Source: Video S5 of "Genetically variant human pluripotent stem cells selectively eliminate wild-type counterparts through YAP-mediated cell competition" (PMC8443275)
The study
The authors grow chromosomally normal (wild-type) human pluripotent stem cells together with variants that acquired extra chromosomal material in culture, and test how the two populations affect each other.

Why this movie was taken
It is one of the drug tests on mixed cultures. Wild-type H7 cells carrying constitutive H2B-RFP (a histone tag; red) share a dish with H7 variant cells stably expressing GFP (green; gains of chromosomes 1, 12, 17q and a 20q copy number variant). The colours mark cell identity only; there is no cell death dye. The culture contains 50 µM z-VAD-FMK, a pan-caspase inhibitor that blocks apoptosis. Single panel; the fluorescence appears overlaid on a grey transmitted-light image. The movie opens with a title card. The printed clock appears to read h:min:s and ends at 71:40:00; the frame count suggests about 20 min between images, but this is not stated. No scale bar is visible in the frames supplied.

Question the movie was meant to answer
With caspases inhibited, what happens to the numbers, arrangement and division of red and green cells over about three days?

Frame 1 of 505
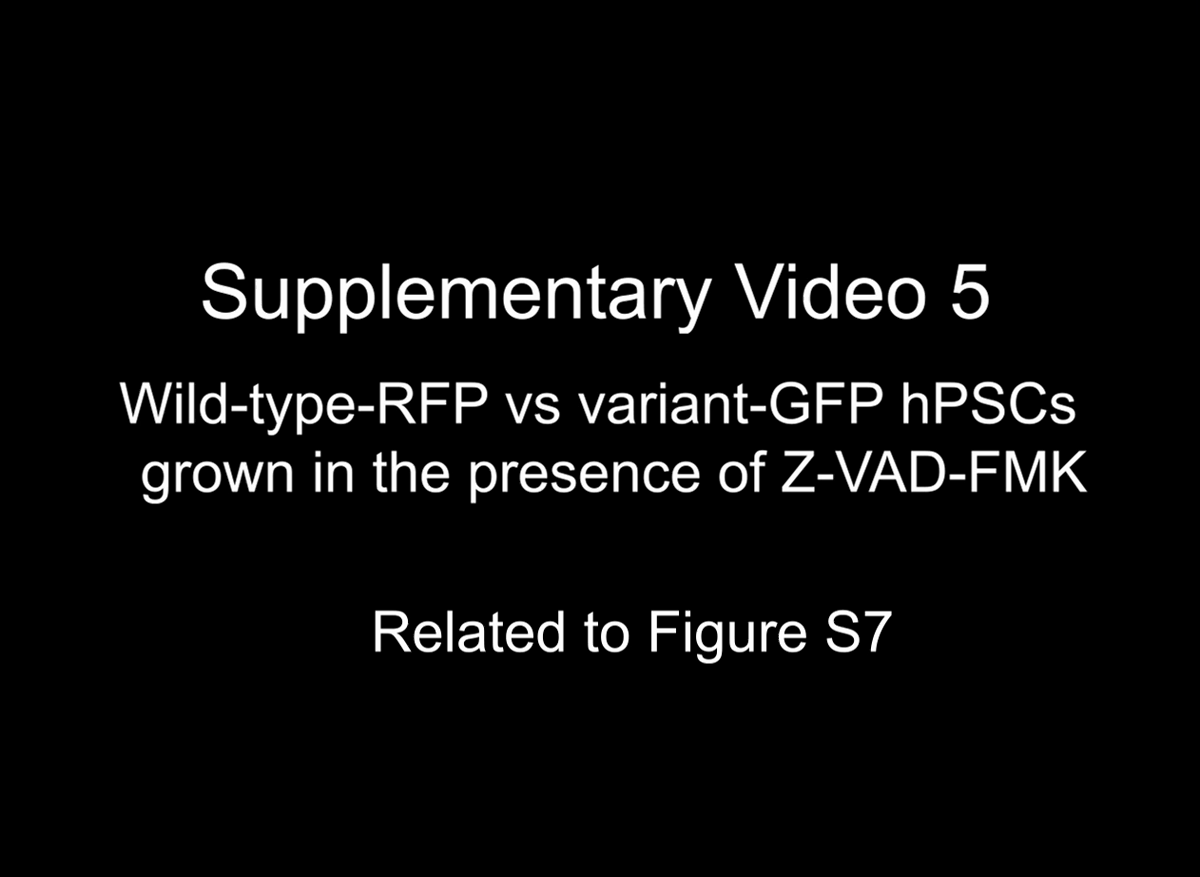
Human pluripotent stem cells grow as tightly packed epithelial colonies, held together by E-cadherin junctions, and they divide quickly while sitting close to the threshold for mitochondrial apoptosis. Here two H7 populations share a dish: wild-type cells, whose chromatin carries H2B-RFP, so that nuclei and condensed mitotic chromosomes should both be readable, and variant cells expressing GFP, with gains of chromosomes 1, 12 and 17q and a 20q copy number variant. In other work, the commonly amplified 20q region includes BCL2L1, whose product BCL-XL restrains cytochrome c release and so protects cells from apoptosis; whether that explains this line's behaviour is a guess here.

Variants could come to dominate by dividing faster, by surviving better, or by making wild-type neighbours die or leave. z-VAD-FMK occupies the catalytic site of caspases and blocks the execution of apoptosis, so it tests how much of any wild-type loss depends on caspases. It need not prevent crowding, extrusion or caspase-independent death, and the markers report identity, not death.

The opening frame is only a title card confirming the mixed culture and the inhibitor, so it shows no cells, and the starting numbers and arrangement remain unknown.

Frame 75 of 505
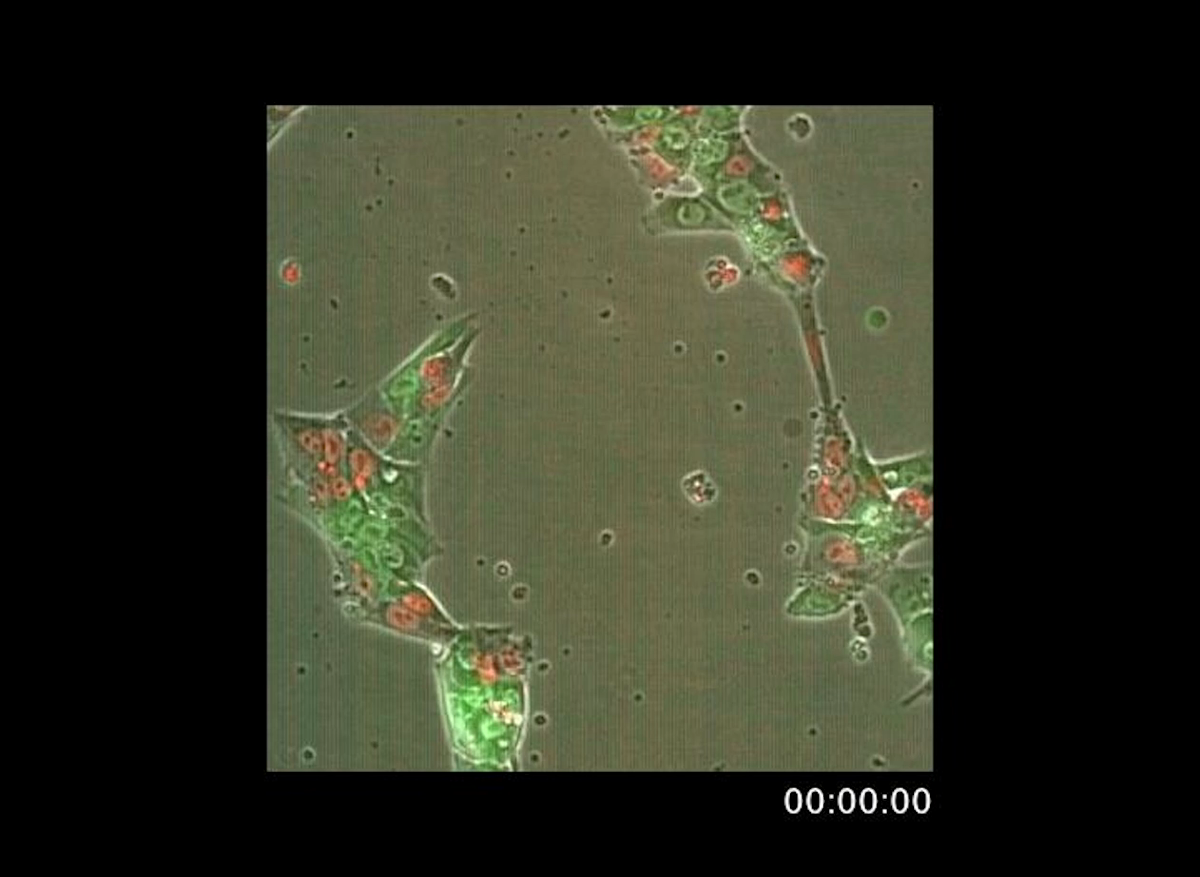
The two populations begin as shared, adherent islands, so wild-type and variant cells already touch while most of the dish remains open. Wild-type nuclei sit in small groups beside GFP-filled variant cells, perhaps as sister clusters from earlier divisions, and neither type clearly dominates. Most H2B-RFP nuclei are large with dark nucleoli, as in interphase; a few compact, bright ones could be mitotic or dying, which one image cannot settle.

Colony margins are smooth and taut, and a wild-type cell is drawn out between two islands with its nucleus elongated along the bridge. Actomyosin tension across adhesive contacts probably produces this shape. Crowding can therefore act within islands despite the free space.

Some rounded, detached bodies between colonies contain clumped H2B-RFP, suggesting that some wild-type cells were lost before the clock started. Whether that preceded z-VAD-FMK is unknown, so these remnants do not show that the inhibitor failed.

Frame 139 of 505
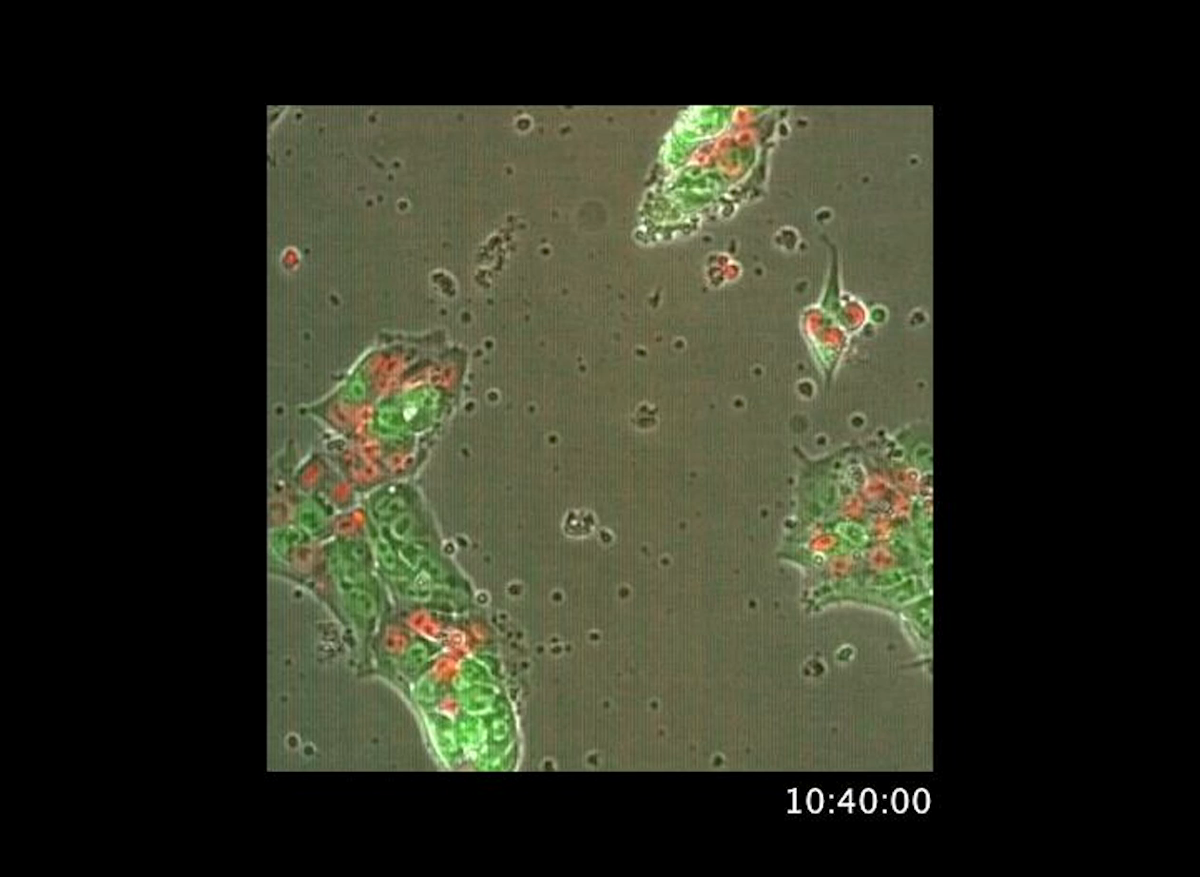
The bridge between the islands fails within two hours, supporting the earlier idea that it was under tension: a small mixed group tears off the upper island at about 1:30, then the bridging cell's tail lets go of the right-hand colony and recoils. The group blebs violently for hours, yet from about 10:10 it smooths, and by 10:40 it has re-spread thin processes around three intact wild-type nuclei while still isolated from every colony. Blebbing here was therefore not a death sentence. In other work, isolated human pluripotent cells show myosin-driven dynamic blebbing with intact mitochondrial potential and no caspase-3/7 activity, and attachment through laminin and integrins stops it, whereas cells that fail to attach later die by apoptosis (PMC6414319). Adhesion to the substrate and to one another probably calmed the group; z-VAD-FMK may have given it time, but this cannot be read here.

Both populations persist and expand. Wild-type cells do divide: in the right-hand colony one condenses its H2B-RFP chromatin, forms a metaphase plate at 1:50 and has two daughter nuclei by 2:00. At least four more clear wild-type divisions follow between 5:30 and 10:30. Wild-type nuclei are more numerous and more tightly packed in the large islands, clustered among variant sheets, with no obvious wholesale loss so far.

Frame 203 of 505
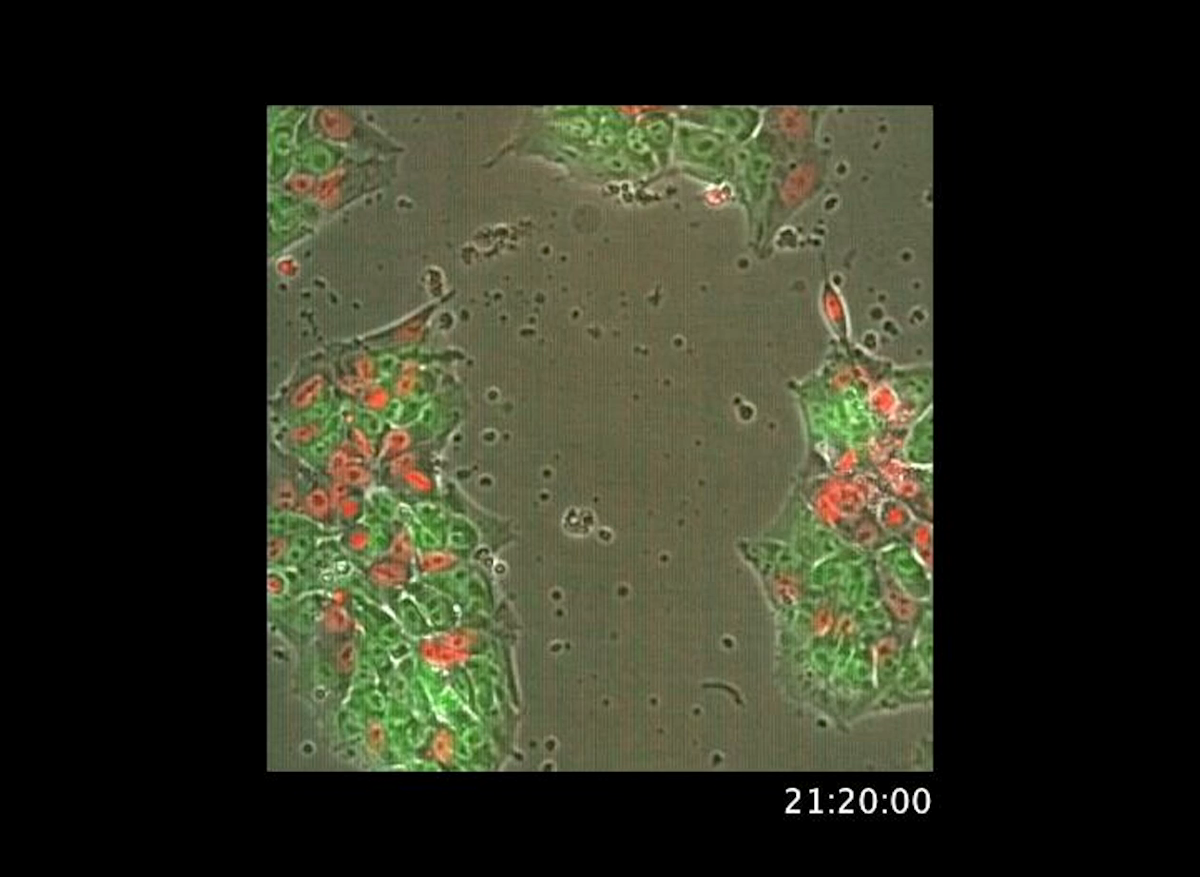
The breakaway group re-enters a colony. The smoothing I noted earlier was temporary: it blebs again along its flanks from about 11:40 while stretching into a spindle, and it still blebs after its lower tip meets the right-hand colony near 13:40. The blebs fade by about 16:00 as it merges. Calm thus came once in isolation and once in contact, so contact is not required; lasting calm in the colony could come from restored cadherin junctions, better substrate adhesion or both. The wild-type cells join this colony's edge, except one that stays drawn out on a thin tail.

The colonies now spread onto free substrate, and the upper one flattens from a domed, blebbing island into a sheet with larger wild-type nuclei at its edge. Wild-type cells keep dividing: about ten form clear H2B-RFP metaphase plates that resolve within 10–20 minutes into daughters, often inside packed wild-type groups, so some of their clustering is sister cells staying together. Deeper inside, variant cells grow numerous, and wild-type cells are pressed together: a row of nuclei in the lower left at 19:30 becomes one tight clump by 21:20. In the right-hand colony, some wild-type clusters lie beside granular material. Crowding by variants could explain the compaction, with caspase-independent death or extrusion contributing to the debris. Many wild-type cells persist.

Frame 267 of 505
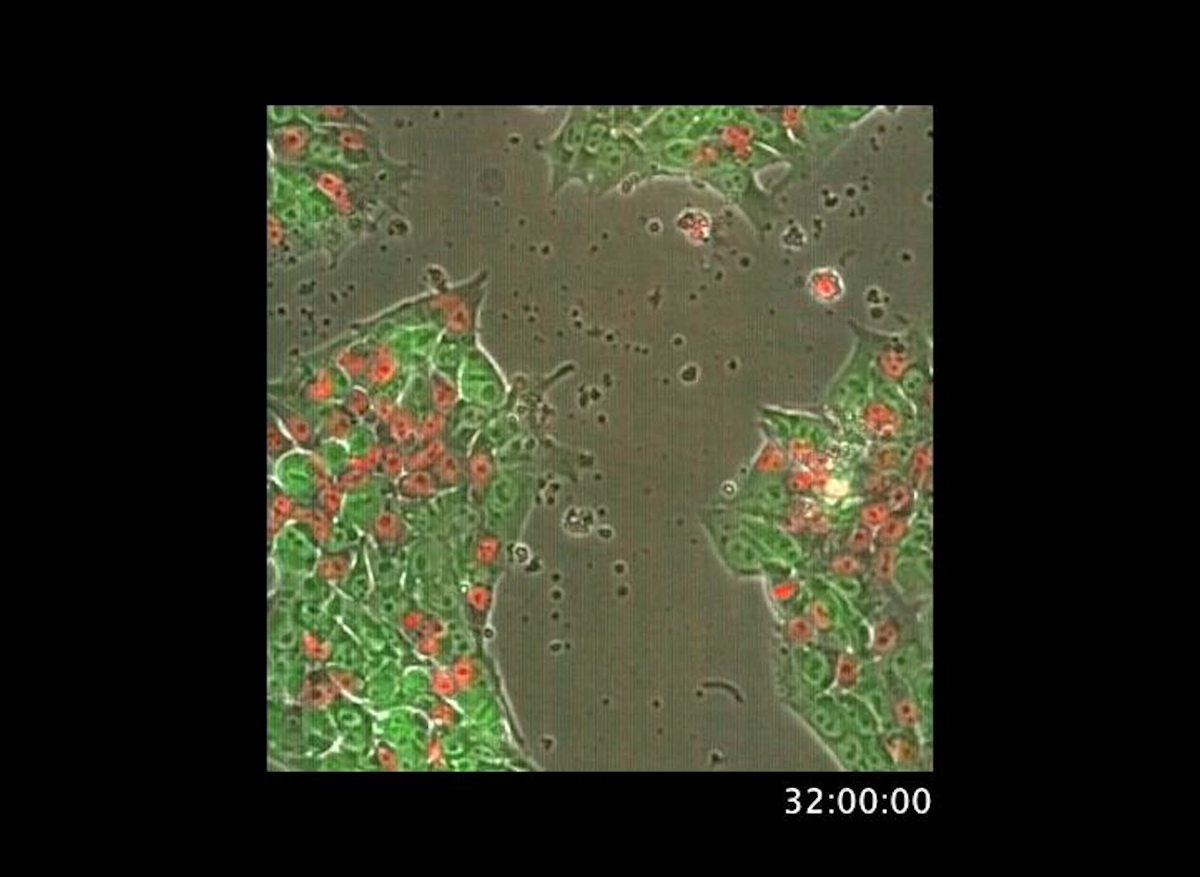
Wild-type cells keep a place in the expanding colonies and divide faster than before: about twenty clear H2B-RFP metaphase plates split into daughters between 21:20 and 32:00, in colony interiors as well as at edges. Division therefore accounts for much of the visible rise in wild-type nuclei, although immigration could add some.

Their compaction proves partly reversible. The clump I described in the lower left island loosens into separate nuclei by about 24:00, regathers and opens again by 32:00, and the right-hand colony's dense cluster opens after 24:50 into spaced nuclei with clear nucleoli. Clumping was thus not a step toward loss in these cells: crowding can probably ease as junctions rearrange and margins spread.

Loss continues locally. The tethered spindle cell rounds up abruptly between 23:10 and 23:40 and stays detached for more than eight hours, too long for an ordinary division. It retains H2B-RFP, so it may be dying slowly with caspases blocked, though viability is unknown. In the right-hand colony, granular material gives way to a bright mound where both markers overlap, probably extruded or dying cells stacked together; overlap alone does not show engulfment or fusion.

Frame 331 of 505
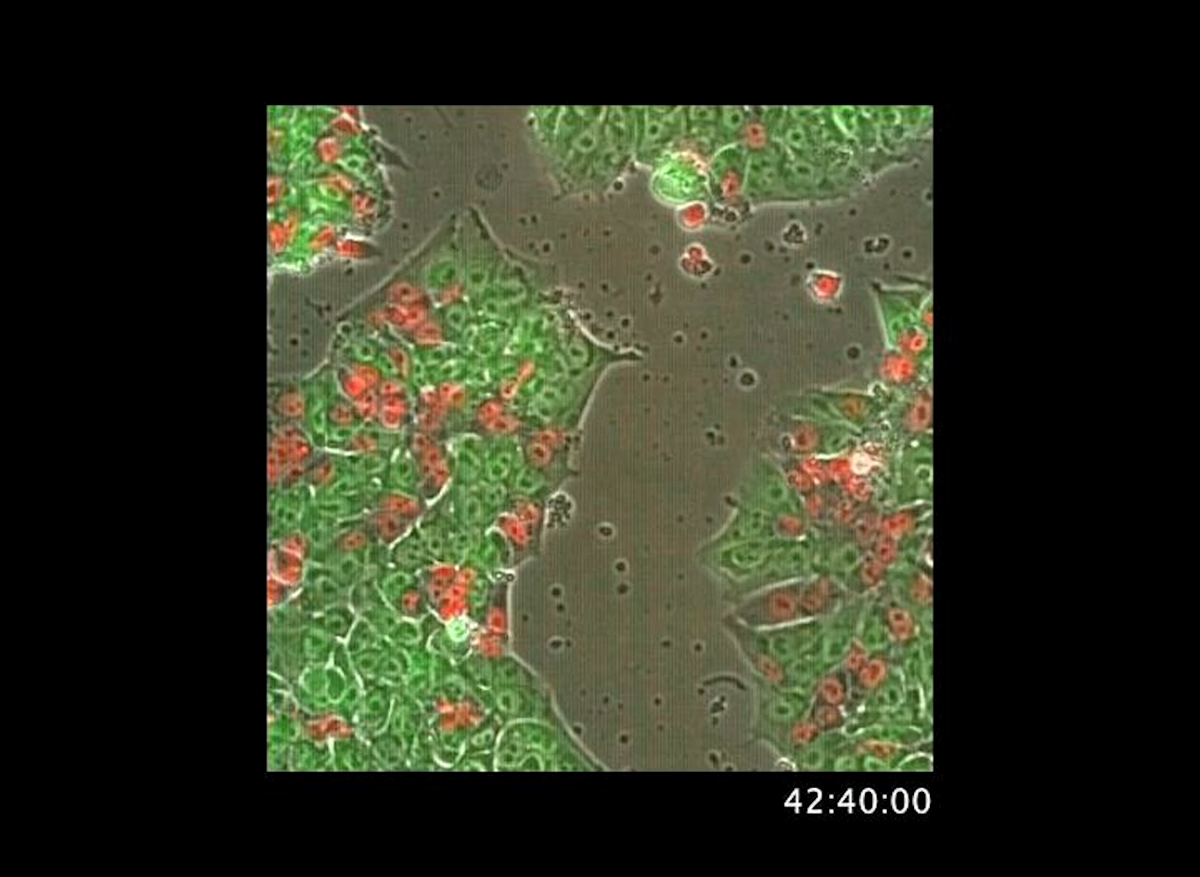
Variant cells now do most of the filling and spreading, while wild-type cells persist but gather into islands. On the free flank of the left colony, a granular, blebbing variant margin smooths into a lobe by 35:30, and by 42:40 the lobe holds many small, closely packed variant nuclei, probably from division plus cells moving in. The adjoining wild-type band, still fairly continuous at 39:10, breaks into compact clumps separated by variant cells. Wild-type nuclei are not fewer here, and at least ten wild-type cells pass from a clear metaphase plate to daughters in this interval, so crowding and differences in adhesion or cortical tension could explain the sorting without death or arrest. Compaction can ease, as I noted, but it also returns.

Removal looks local. Beside a bulging variant mass in the upper colony, a rounded wild-type cell appears at the margin at 42:30; its chromatin forms no plate, so it may be squeezed out rather than dividing. The detached former spindle cell still keeps H2B-RFP after about 19 hours, without a process or flattened edge that would show re-attachment, so its fate stays open.

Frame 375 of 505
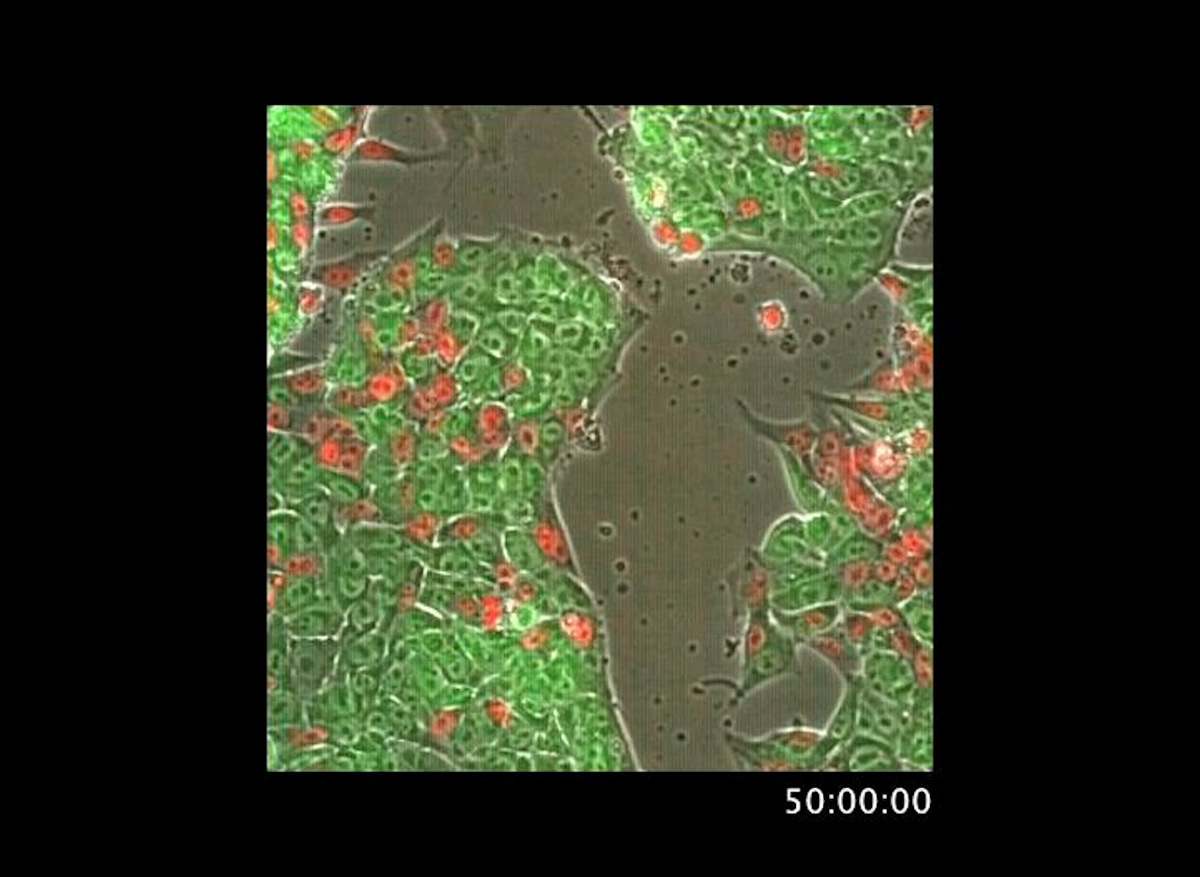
Variant cells keep filling the sheets, but the wild-type islands I described are not stable. In the left colony, several clumps loosen into single nuclei or small groups with variant cells between them, probably because junctions remodel as the lobe packs with small variant nuclei. Wild-type cells remain plentiful and still divide: one rounds up at the right-hand colony's edge with a metaphase plate at 45:10 and has two daughters by 45:30, and about five others divide by 50:00. One compact group thins into a few bright nuclei beside refractile granules, which suggests local extrusion or caspase-independent death. At the right-hand colony's edge a wild-type nucleus sits inside a rounded variant rim from about 43:20 to 46:20, clearest at 45:10; this could be a cell-in-cell event, but overlap is not excluded. A briefer ring appears in the left colony around 47:30.

Tension still shapes the colonies. The upper colony's left flank pulls in, the right-hand colony tears open after 47:30, and wild-type cells on free edges stretch into spindles with long processes. The margin's rounded wild-type cell re-merges by 42:50 and the variant bulge flattens by 43:50, so neither change lasted. The detached wild-type cell is brushed by the upper colony's edge near 47:20 and comes free again, so it is only loosely attached; it is still round at 50:00.

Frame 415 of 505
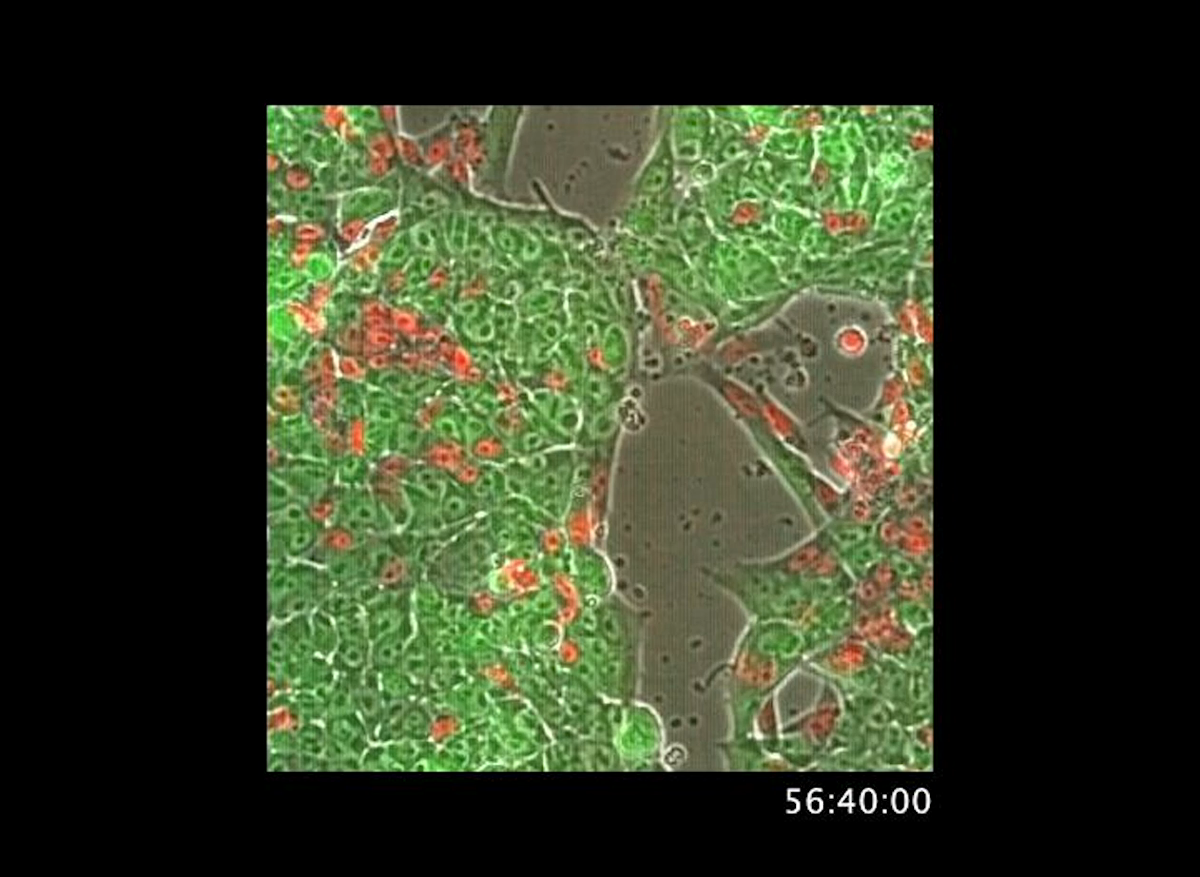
The separate colonies are fusing into one sheet, and wild-type cells help bridge them. Two compact wild-type cells at the upper colony's margin spread into the gap after 50:00 and send out processes, while wild-type spindles from the right-hand colony lengthen toward them; by 56:40 these strands join all three colonies. Rounding at a margin was therefore reversible, and these cells still adhere and probably pull. The left and upper-left colonies also close their gap as dense variant sheets advance, likely through division and spreading together, and the tear in the right-hand colony narrows.

As free space disappears, wild-type nuclei in the left colony gather into a tight band, consistent with lateral crowding or sorting. Wild-type cells still divide, with about seven clear metaphase plates here, but from a larger population than before, so the frequency per cell has probably begun to fall. Many remain, but in the right-hand cluster some break into smaller H2B-RFP clumps among refractile bodies, suggesting local caspase-independent death or incomplete inhibition. The detached cell stays round with its H2B-RFP intact, so its viability remains unresolved.

